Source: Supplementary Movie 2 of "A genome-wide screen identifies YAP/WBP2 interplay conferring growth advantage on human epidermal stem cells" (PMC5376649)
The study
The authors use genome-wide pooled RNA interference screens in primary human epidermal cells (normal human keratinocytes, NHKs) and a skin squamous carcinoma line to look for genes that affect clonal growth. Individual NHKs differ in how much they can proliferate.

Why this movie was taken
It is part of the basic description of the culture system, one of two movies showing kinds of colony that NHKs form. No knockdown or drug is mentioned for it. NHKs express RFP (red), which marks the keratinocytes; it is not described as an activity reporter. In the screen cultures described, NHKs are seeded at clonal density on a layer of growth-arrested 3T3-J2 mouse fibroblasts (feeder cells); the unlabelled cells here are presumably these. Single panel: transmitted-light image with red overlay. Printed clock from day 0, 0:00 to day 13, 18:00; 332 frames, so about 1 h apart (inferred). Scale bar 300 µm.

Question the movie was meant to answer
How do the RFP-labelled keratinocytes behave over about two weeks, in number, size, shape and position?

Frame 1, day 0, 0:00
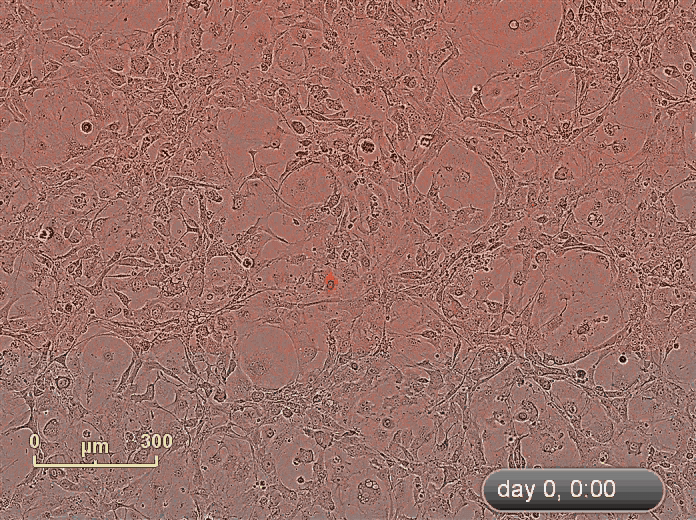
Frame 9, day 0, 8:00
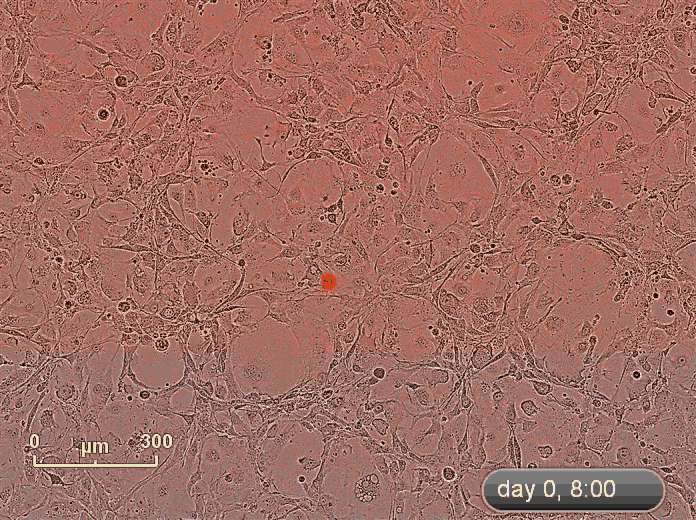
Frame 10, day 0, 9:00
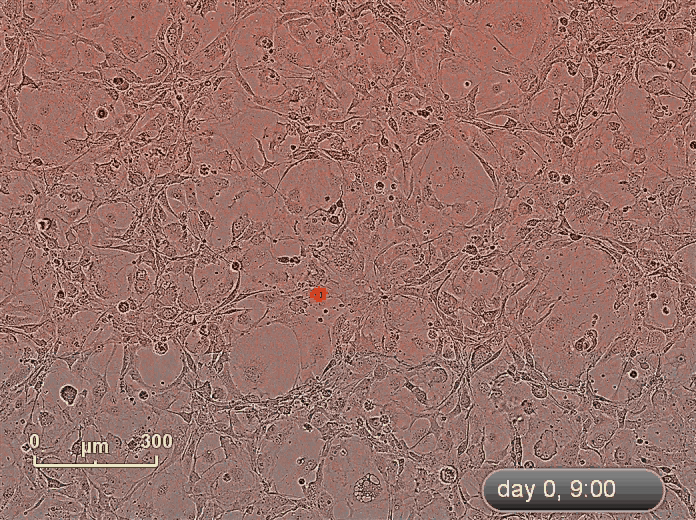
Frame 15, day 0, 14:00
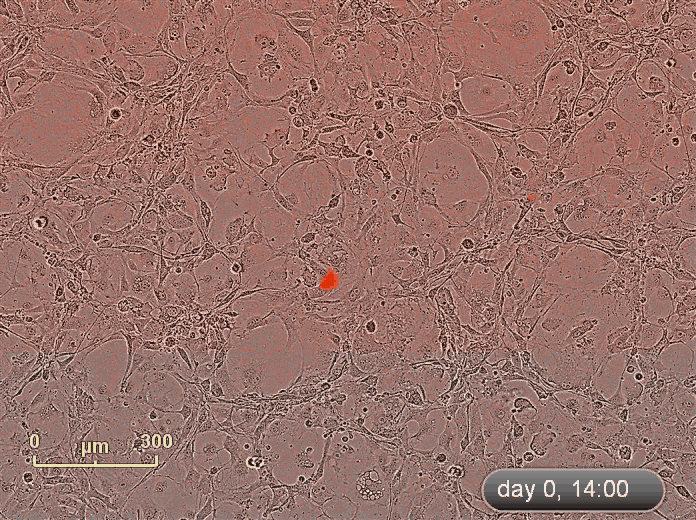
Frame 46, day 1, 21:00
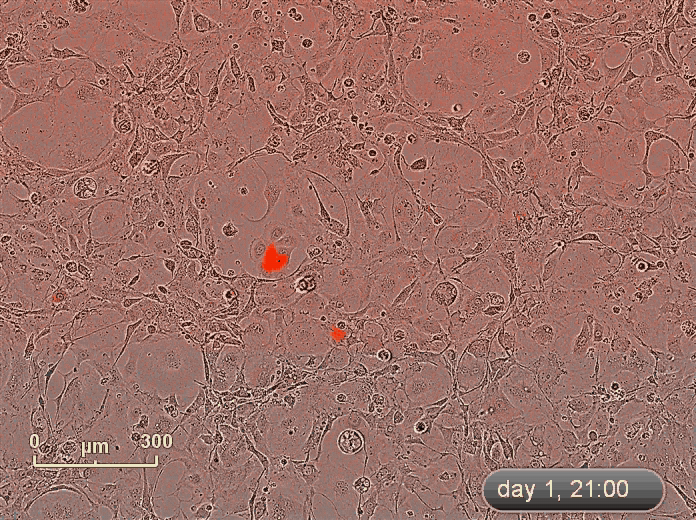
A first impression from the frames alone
RFP brightness runs opposite to colony formation. Seen: the brightest individually followed cells (the first cell, the second bright cell, and the large bright cell that joins the compact colony on day 3) show no visible mitosis. The caught divisions and the rise in nuclei occur among cells whose RFP is so weak that they emerge gradually from background. Established: a stable protein is diluted by division and accumulates in arrested or enlarging cells. Inference: brightness may act as an unintended record of division history, or strong expression or high vector load may impair growth. If so, following the most visible cell as the founder would select against growing cells. Only a few cells were followed, and one is inside a colony where contacts are hard to resolve.

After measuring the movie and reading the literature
Most bright lone skin cells barely divide
In two films of red-labelled human skin cells, four of seven bright objects showed no division in the frames viewed and three cell groups were dimmer, but three bright objects held or probably became several cells, so brightness goes only loosely with poor growth and the cause was not tested.

The tests that would settle this could not be run: cells were not sorted by brightness, vector load and time since transduction are unknown, and no founder of a dim colony was seen as a single cell. What remains is a loose association in few objects, with clear exceptions.

Of seven bright objects examined in two movies, four showed no division in the frames viewed. One gained about 13-fold in red over two days and collapsed. One in the companion movie roughly tripled early and stayed a single body for about 150 h, but later lost most of its signal. One sat inside a colony where its identity is partly inferred, and one was lost after a short record. The other three speak against the claim. The first reader's second bright cell became two bright bodies whose summed signal resembles the single body before, probably a division although no rounding was caught. A companion-movie object became a cluster as bright per cell as lone cells. The brightest patch of the main movie includes several moderately bright neighbours.

Three groups were dimmer. The compact colony of about 28-30 nuclei had about 3-4k units per nucleus on day 4, some tenfold below the second bright cell at that time. By days 5-6 the gap was only four- to fivefold. A six-nucleus cluster was intermediate, and the expanding stem-cell colony was barely above background, too confluent for a per-cell value.

Accumulation of stable RFP in cells that pause, and sharing-out in cells that divide, is my best guess at even odds. Three of three usable early tracks brightened without division seen. That rise could instead be expression building after transduction or cells emerging from beneath feeders. The late dimming of one cell, the bright cluster, and a colony signal that rises and then falls do not fit simple accumulation. Fixed vector differences, differentiation and toxicity remain untested.

In what I read, the source paper uses RFP only as label, control or titre signal: main-text passages, Figures 1 and 3, and passages of the supplement and review file. Supplementary Figure 8 was read only as a legend and Figures 2 and 4-7 were not opened. The nearest opened paper labels feeder-grown keratinocytes with lentiviral EGFP but gives bulk measures; another compares the two growth behaviours without brightness. The modest caution that survives is that cells bright enough to follow from the start need not represent the founders of growing colonies.

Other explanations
1. Founder differences in vector copy number or integration site, about 20%. For: D and the top-edge patch are bright and multicellular; the paper uses MOI 0.5 in the screen and MOI 5 for TurboRFP, but the movies' vector was not found. Against: alone it does not explain brightening within a cell. Untested.
2. Expression still rising after recent transduction, or cells emerging from under feeders, about 12%. For: A, B and C all rise in the first days. Against: C keeps rising to about frame 180. Untested.
3. Promoter activity, volume or thickness changing with differentiation, about 12%. For: the paper reads enlargement in abortive colonies as differentiation. No second reporter, untested.
4. Toxicity of strong RFP or vector load, about 5%. For: A collapses when brightest (1 death). Against: C persists for days.
5. Display artefact as the whole cause, about 1%: B and the compact colony, and C and the stem colony, are compared in the same frames. The A comparison is across different times (A is gone before the compact colony is clear). Background red drifts and has a vertical gradient, so weak signals are uncertain.
Visibility bias applies under every rival: dim founders are below detection.

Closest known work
Nearest opened: PMC3854753 (passages), lentiviral EGFP in human keratinocytes on mitomycin-treated 3T3 feeders. Same: vector-labelled keratinocytes on feeders, growth followed. Different: bulk expression rises with virus dose, and the growth inhibition in the passages comes from polybrene; no brightness of single cells against clone size in what I read.
PMC10935907 (passages): live imaging separates expanding from differentiating keratinocyte colonies with different cycle lengths. Same: growth behaviours. Different: no fluorescent-protein brightness in what I read.
Search openings only: PMC7072063, PMC4430915 (GFP intensity and adenoviral dose).
Left as new: only the anecdotal pairing of ordinary RFP brightness with growth in 7 bright objects and 3 dim groups. Dilution of stable protein by division is established knowledge.

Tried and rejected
Strict rule that bright cells do not divide: rejected, 3 of 7 objects against. B dividing at frames 92-96: a feeder lies across it. C dividing at 204-212: not resolvable. Stem-colony signal after frame 122: background becomes the colony itself and the value goes negative (-1.6 at frame 130). Stem-colony nuclei: not countable. Within-colony rise as a test of dilution: not accepted, because it reverses and depends on the mask. Not done: independent check of the first reader's caught divisions in dim cells; tracking of every bright speck; the left-hand dim colony of the main movie was viewed but not measured. Literature: seven searches, none returned a direct match, which is not proof of absence.

